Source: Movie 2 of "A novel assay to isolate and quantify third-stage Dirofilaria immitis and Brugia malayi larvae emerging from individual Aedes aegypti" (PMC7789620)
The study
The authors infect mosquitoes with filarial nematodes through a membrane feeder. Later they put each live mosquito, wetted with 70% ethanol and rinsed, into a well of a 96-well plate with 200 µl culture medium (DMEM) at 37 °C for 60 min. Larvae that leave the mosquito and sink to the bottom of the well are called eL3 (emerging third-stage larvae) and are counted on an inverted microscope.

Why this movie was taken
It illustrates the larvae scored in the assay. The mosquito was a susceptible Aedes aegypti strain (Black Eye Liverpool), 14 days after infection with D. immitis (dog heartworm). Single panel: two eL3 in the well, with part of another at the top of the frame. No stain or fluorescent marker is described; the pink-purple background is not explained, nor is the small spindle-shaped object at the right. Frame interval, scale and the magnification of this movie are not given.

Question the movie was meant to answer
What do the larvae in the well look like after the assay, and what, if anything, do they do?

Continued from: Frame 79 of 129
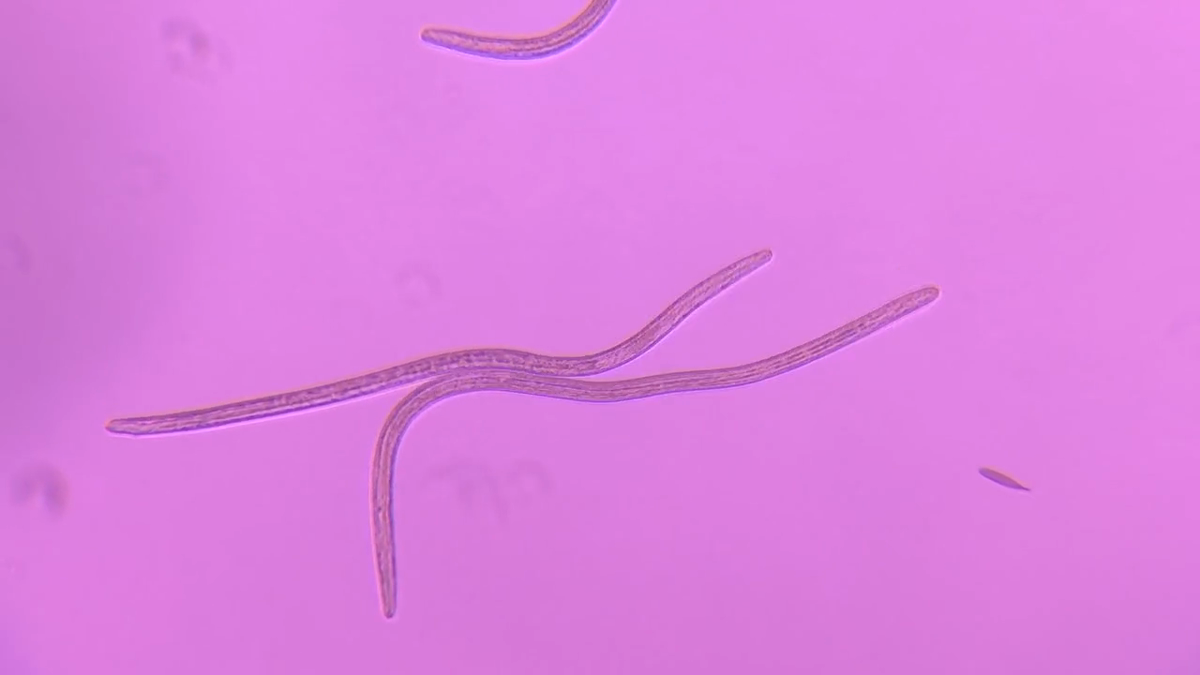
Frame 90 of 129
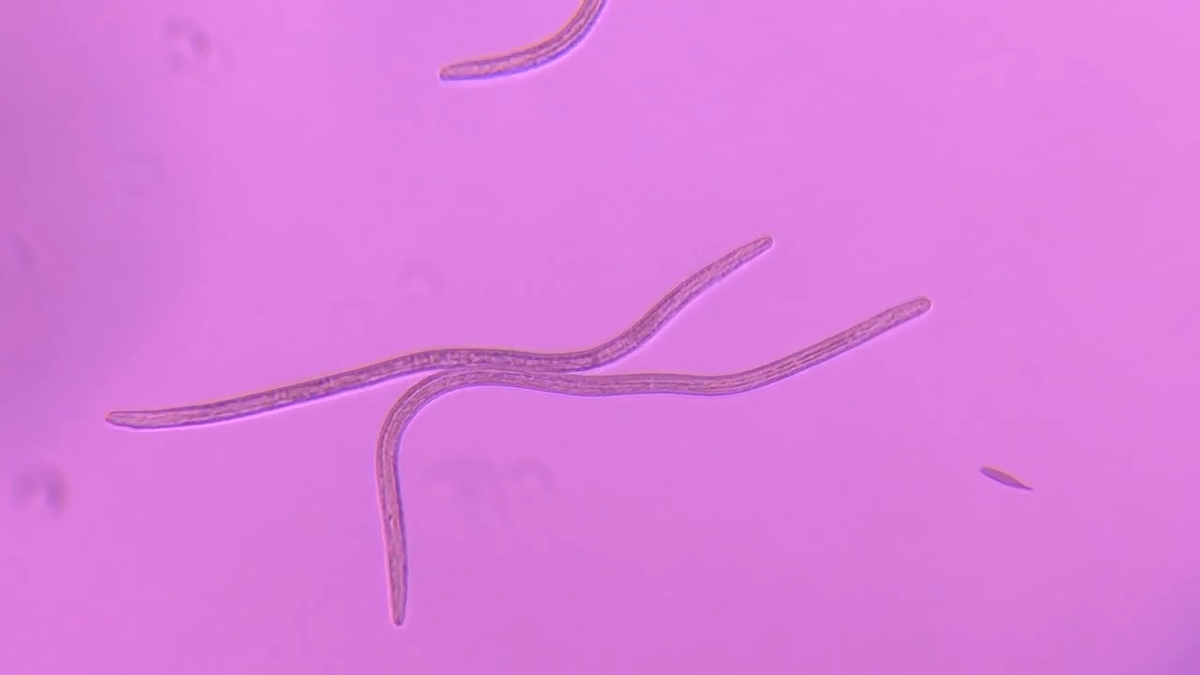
The lower larva folds, releases and begins folding again. Its short arm swings inward while its far tip lowers; the mid-body trough flattens and the sharpest upward bend sits farther along the far arm. Most of this reverses within a few frames, then returns quickly at the end. Muscle shortening inside the shoulder and at the far bend probably recurs together, so the coordinated pattern I had downgraded regains support. Because the bends return to nearly the same sites, little thrust results.

The third larva advances, withdraws and advances nearly in phase, and the upper larva's free end rises, lowers and rises on similar timing. The lower and third larvae now both repeat about every seven frames, and two worms bending at nearly equal pace would stay aligned for several cycles without influencing each other. Matching alone therefore does not show coupling. Contact between the two whole larvae could transmit force directly; the third touches neither in view, so only weak fluid coupling or a shared disturbance could link it. The steady scale argues against bulk drift, unless it is stuck to the plastic. Synchrony between the worms' nervous systems cannot be inferred.

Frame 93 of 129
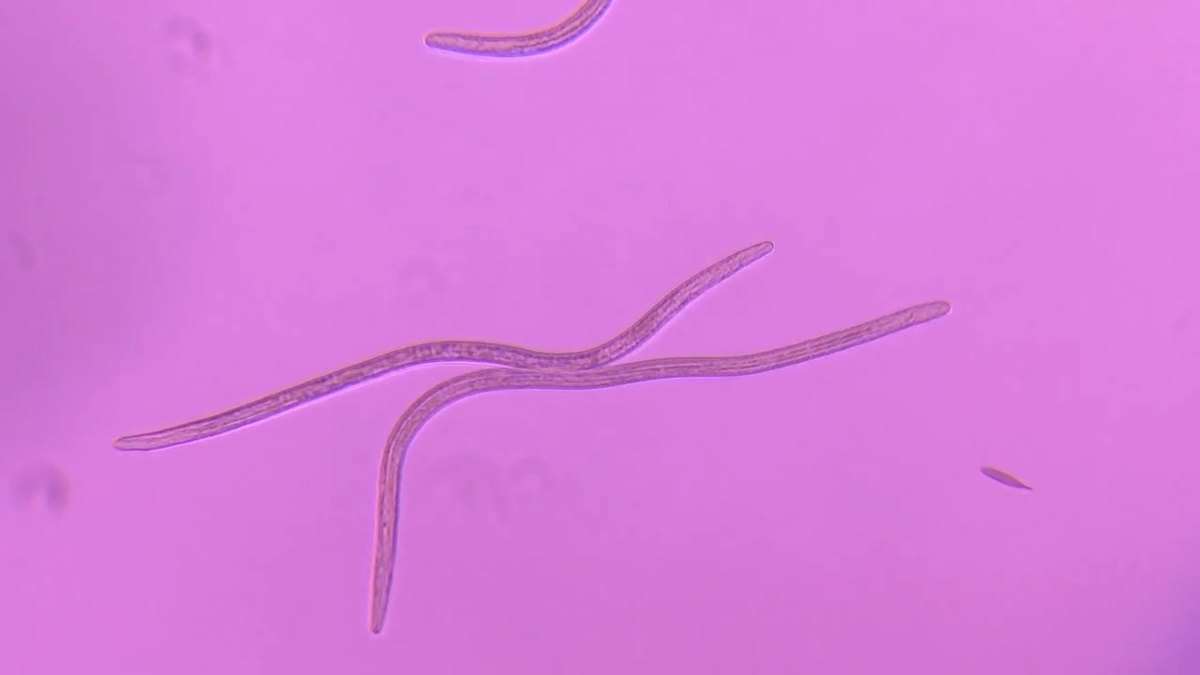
The lower larva releases its fold again, and in the same order as in its last release. The far curve starts opening early and moves that tip outward fairly steadily, while the short arm starts slowly and swings out fastest at the end. The mid-body trough nearly straightens. Probably muscle inside the far bend relaxes before muscle inside the shoulder, with cuticle recoil helping. This repeated order suggests a regular release sequence, though two examples do not show a travelling wave.

As the shoulder broadens it parts from the neighbour, and contact shifts along to the lower larva's mid-body and the upper larva's dip. The upper larva arches its mid-body crest while its opposite end lowers steadily and its free end lowers slightly. Both ends drop, so a simple tilt from being pushed does not explain it; muscle inside the crest is probably shortening.

The third larva withdraws throughout this release, so the matched timing continues, still without a known cause.

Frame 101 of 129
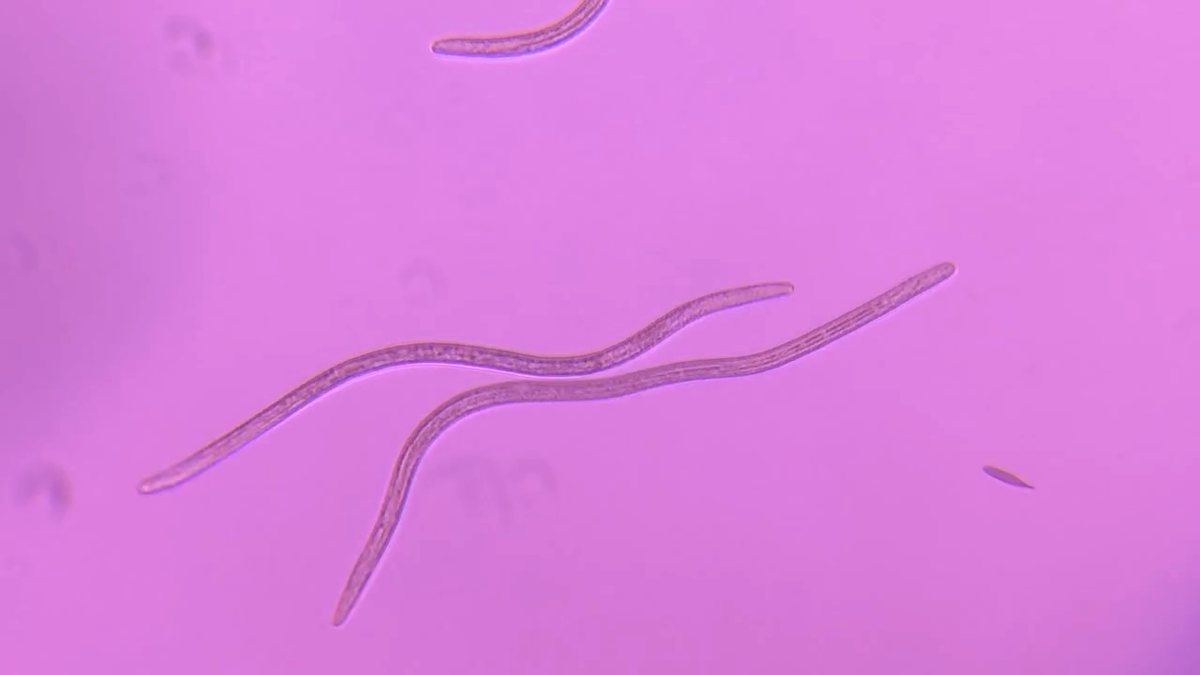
The lower larva finishes its release, makes one brief, partial fold and then opens much wider. During the fold its short arm swings inward and its far tip lowers, and its mid-body rides against its neighbour until the two bodies overlap, one lying partly over or under the other. They are therefore not confined to a single plane on the well floor. Both ends then swing outward rapidly together as the shoulder broadens, probably because longitudinal muscle inside that bend relaxes, with cuticle recoil helping. Because both ends start opening at about the same time, the far-curve-first release order I proposed is not a fixed sequence.

The upper larva changes most during that same release. It drops both ends quickly, broadening its mid-body arch and curving its free end over again near the tip. Both ends keep lowering as the larvae separate, so the neighbour is not pushing them; same-side muscle shortening in the arch and tip is likelier.

The third larva again advances with the fold and withdraws with the release, extending the matched timing without revealing its cause. The larvae remain vigorous, but their bends still give no clear travel.

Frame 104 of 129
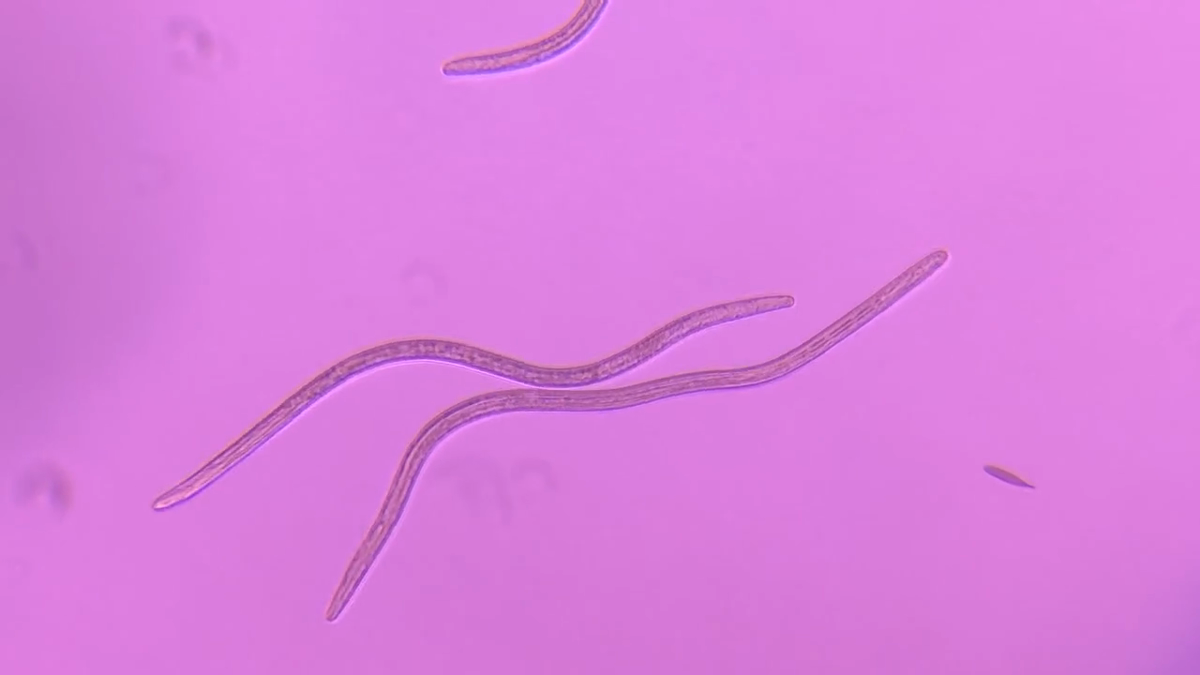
The two whole larvae reach the end of their opening stroke and nearly stop, while the third has already started its next one. The upper larva does most of its moving at the start: both ends drop and its mid-body arch steepens along with the dip beyond it, then it holds that shape. Muscle inside the arch and dip probably stays shortened, because passive cuticle recoil would flatten these bends. The brief curl near its free tip eases slightly.

The lower larva makes a last small swing outward with both ends, then its tips barely begin to draw inward, probably the turn from release toward a new fold. Its mid-body sinks, so a gap opens before the neighbour's deepening dip closes it again; the two are not pressing on each other throughout.

The third larva advances throughout, fastest at the end. It starts before the lower one turns inward, so their matched timing is looser than I described, which argues against a single shared disturbance driving both.

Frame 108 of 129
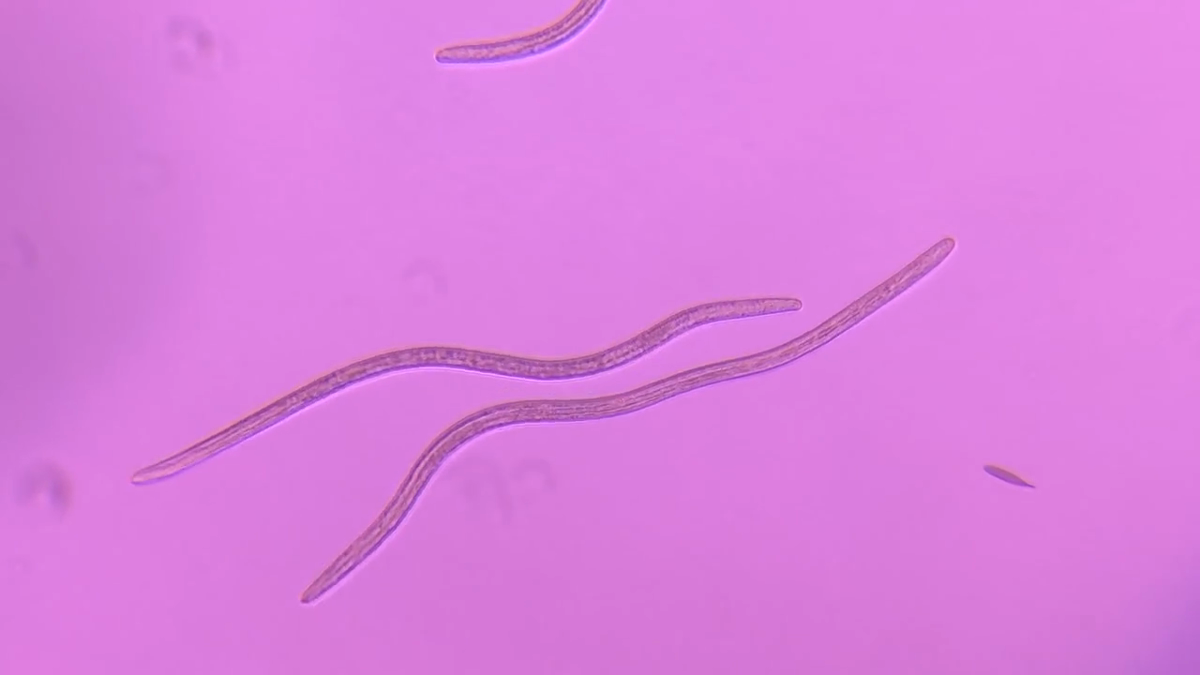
The two whole larvae now straighten along most of their length. The lower one keeps opening its shoulder: its short arm swings outward fast at first and then nearly stops, while the curve in its far arm becomes shallower without disappearing and that tip moves outward more slightly. So my suggestion that it was turning toward a new fold was wrong.

The upper larva then releases the arch and dip I had described as held. Its opposite end lifts slowly at first and fastest in the last step, as both bends flatten with little shift along the body. Longitudinal muscle inside these bends is probably relaxing, with cuticle recoil helping to straighten the worm. A gap opens early and widens, and most of the upper larva's straightening follows, so neither contact nor a neighbour's push drives it.

The third larva stops advancing and its tip lifts back toward the field edge, mostly mid-interval, between the lower larva's early movement and the upper one's late movement. The three worms overlap in activity without moving in strict step.

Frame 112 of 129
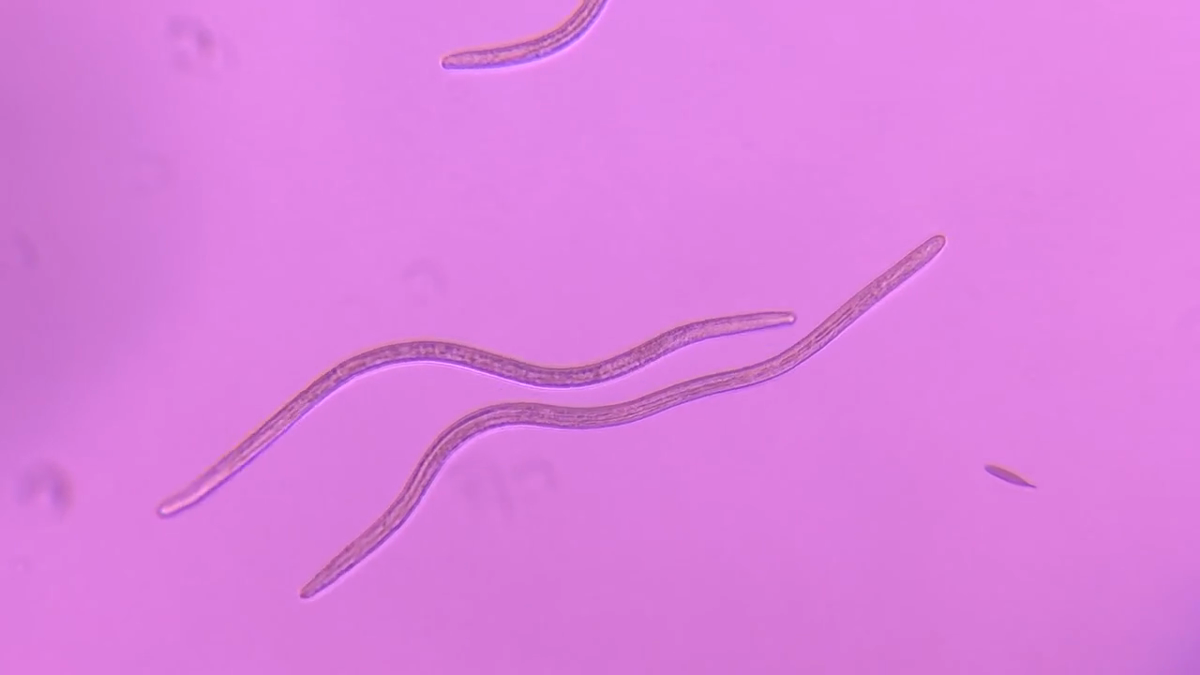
The upper larva finishes straightening and then rebuilds the arch and dip it had just released. Both of its ends lift a little further, nearly pause, then lower rapidly together over the last two steps. Longitudinal muscle on the inner side of each bend is probably shortening again, since passive recoil would keep flattening the worm. Within this one cycle the arch and dip return at nearly the same sites. Compared with the start, however, the crest has crept from about two-thirds of the way along the body to less than half, measured from the formerly hooked end. Each fast bend is nearly standing, but the whole pattern is slowly passing along the body.

The lower larva is turning more gently from release to bending. Its shoulder tightens slightly, its mid-body trough deepens and the curve in its far arm sharpens, drawing the tips only slightly closer. The two larvae stay apart throughout, although the gap narrows as the upper one's dip descends, so neither needs contact to start a bend.

The third larva's tip dips only slightly. The near-straight shapes were therefore a brief phase of the bending, not lasting paralysis.

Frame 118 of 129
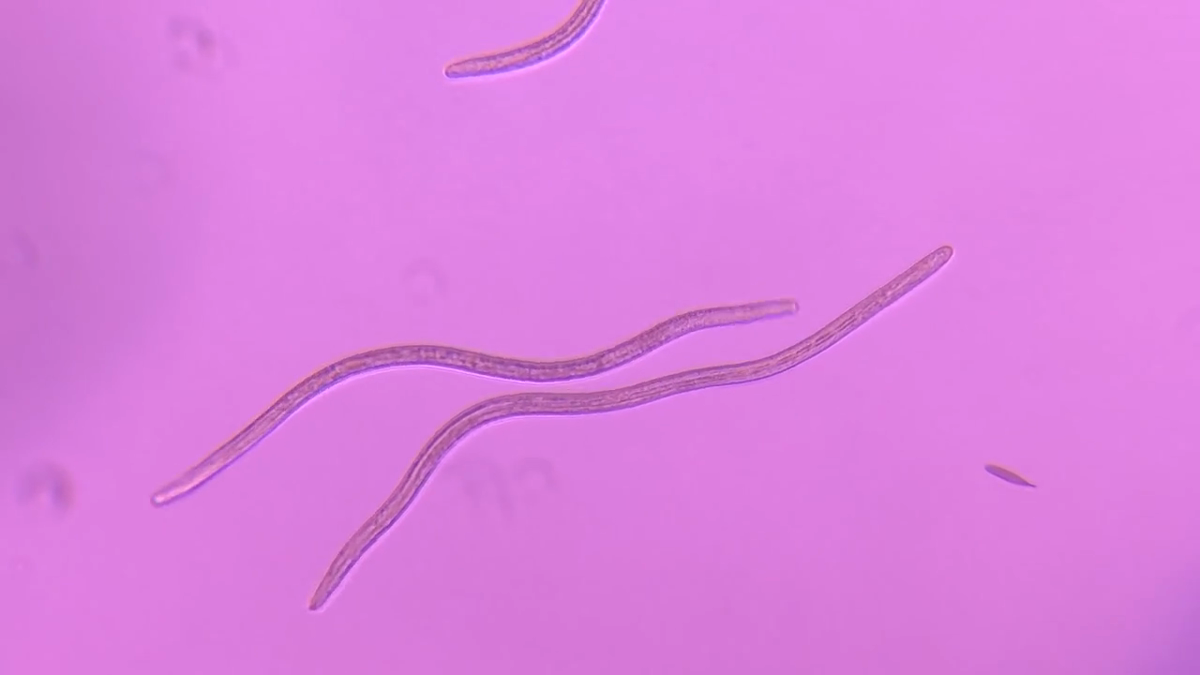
All three larvae reverse their bending at about the same time, restoring the close timing that had loosened. The upper larva first deepens its arch and curls its free end down until the tip meets or overlaps its neighbour. It holds that shape briefly, then lifts both ends with increasing speed. Longitudinal muscle inside the arch and curl probably shortens and then relaxes, with cuticle recoil or opposing contraction helping. Touch could have prompted the turn, but the distant end reverses too, and an earlier curl at this tip released without contact.

The lower larva first broadens its shoulder and flattens its trough, undoing the slight bend it had just made. It then folds gently again: the short arm swings inward and the far tip lowers slightly. The third larva withdraws a little, then advances with that fold.

The scale shows no matching movement, so bulk drift is still unlikely, but coincidence and weak mechanical coupling both remain possible. The larvae still gain no clear ground.

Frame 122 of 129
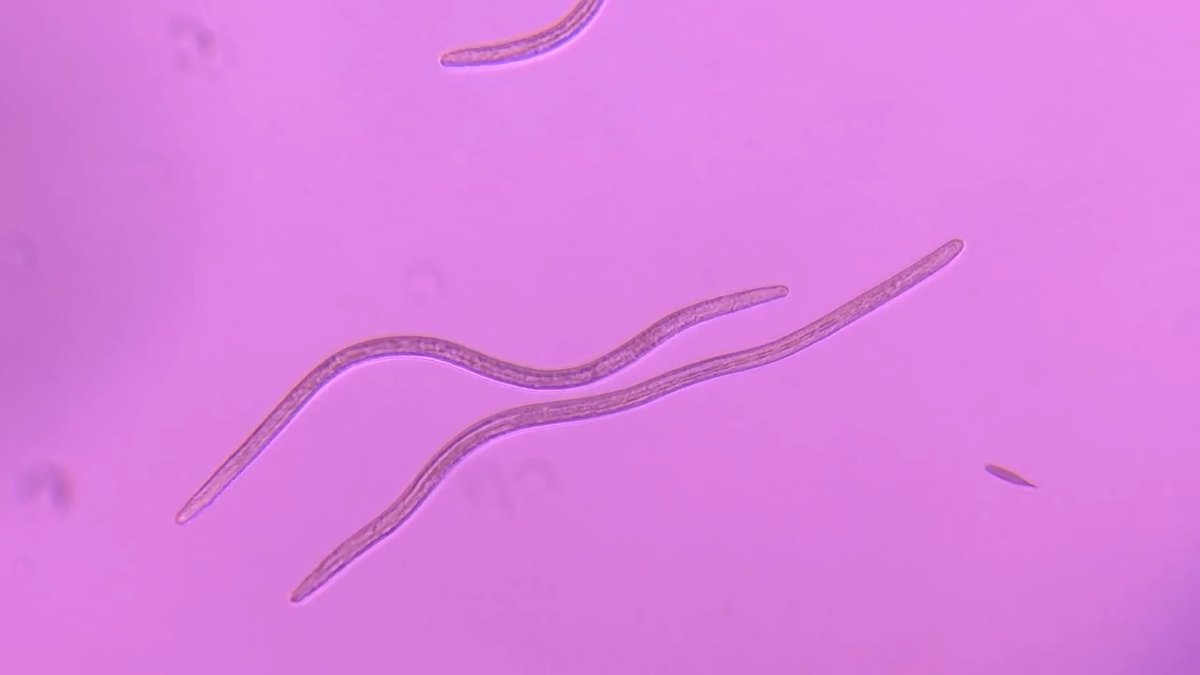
The upper larva finishes its upstroke and turns into a new bend, while the lower one releases its gentle fold. The upper larva's free end lifts fast at first and then eases back down, while its opposite end lifts slightly before lowering with increasing speed. The arch and the dip both deepen, so longitudinal muscle inside each bend is probably shortening again. The texture change inside this larva is a fixed body mark about seven-tenths of the way along. Earlier it lay just beyond the crest; it now lies just beyond the dip. The whole bend pattern has therefore passed slowly along the body toward the formerly hooked end, although each fast bend grows and fades nearly in place.

The lower larva moves more evenly: its short arm swings outward, its shoulder broadens and its far curve opens, probably through muscle relaxation and cuticle recoil. A narrow gap remains at the dip, so direct pushing there is unlikely to explain either change.

The third larva's tip withdraws mostly early, then nearly stops while the lower larva keeps opening. They again move in matching directions, but not in strict step.

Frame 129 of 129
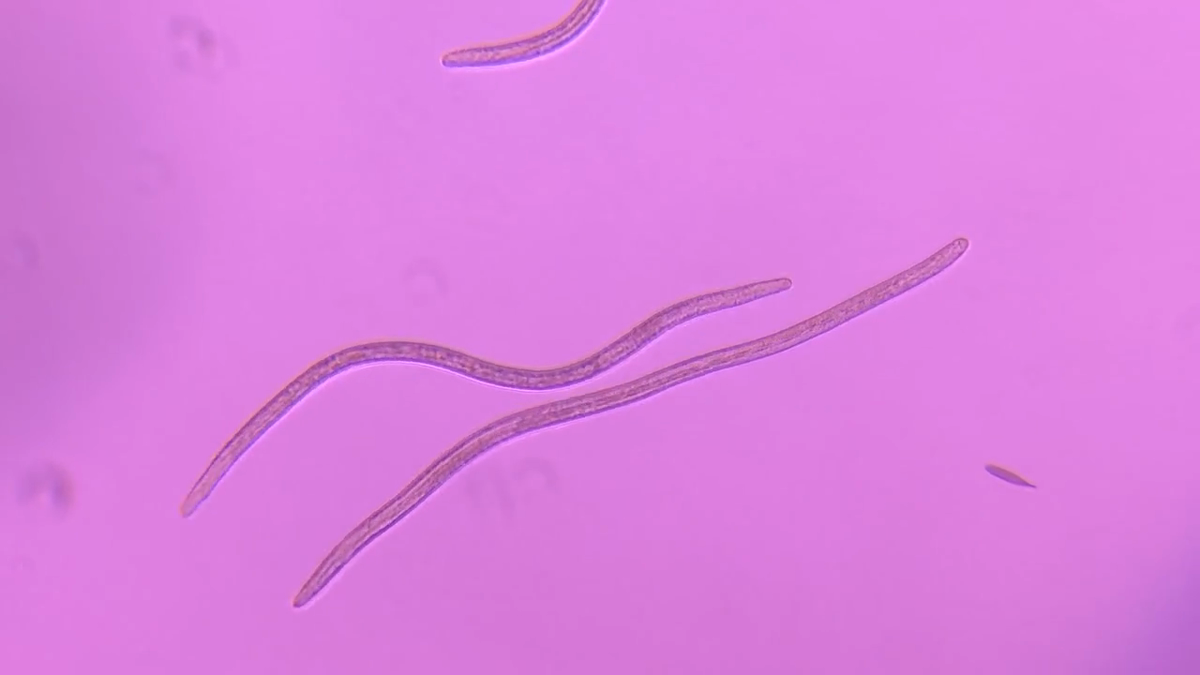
All three larvae complete one more bend and release. First, both ends of each whole larva lower while their mid-bodies rise slightly, and the third larva makes one of its largest advances. Ends and middle moving in opposite directions fits worms bending themselves rather than being carried by the medium; longitudinal muscle inside the upper larva's arch and the lower one's shoulder is probably shortening.

The upper and third larvae then reverse quickly, while the lower one lags briefly before both its ends swing outward. Its shoulder broadens and its trough nearly disappears, probably through muscle relaxation and cuticle recoil. By the end, the upper and third larvae begin turning back while the lower still opens. This repeated near-match with a lag fits similar separate rhythms or weak mechanical coupling. A gap persists between the whole larvae, so direct pushing is unlikely.

The tips finish close to where this cycle began, but the upper larva's bends have shifted a little further toward the formerly hooked end. Across the movie the larvae remain intact and vigorous after emergence. Fast bends that recur at nearly the same sites, over only a slow drift of the upper larva's pattern, give no clear travel; infectivity itself is not tested here.

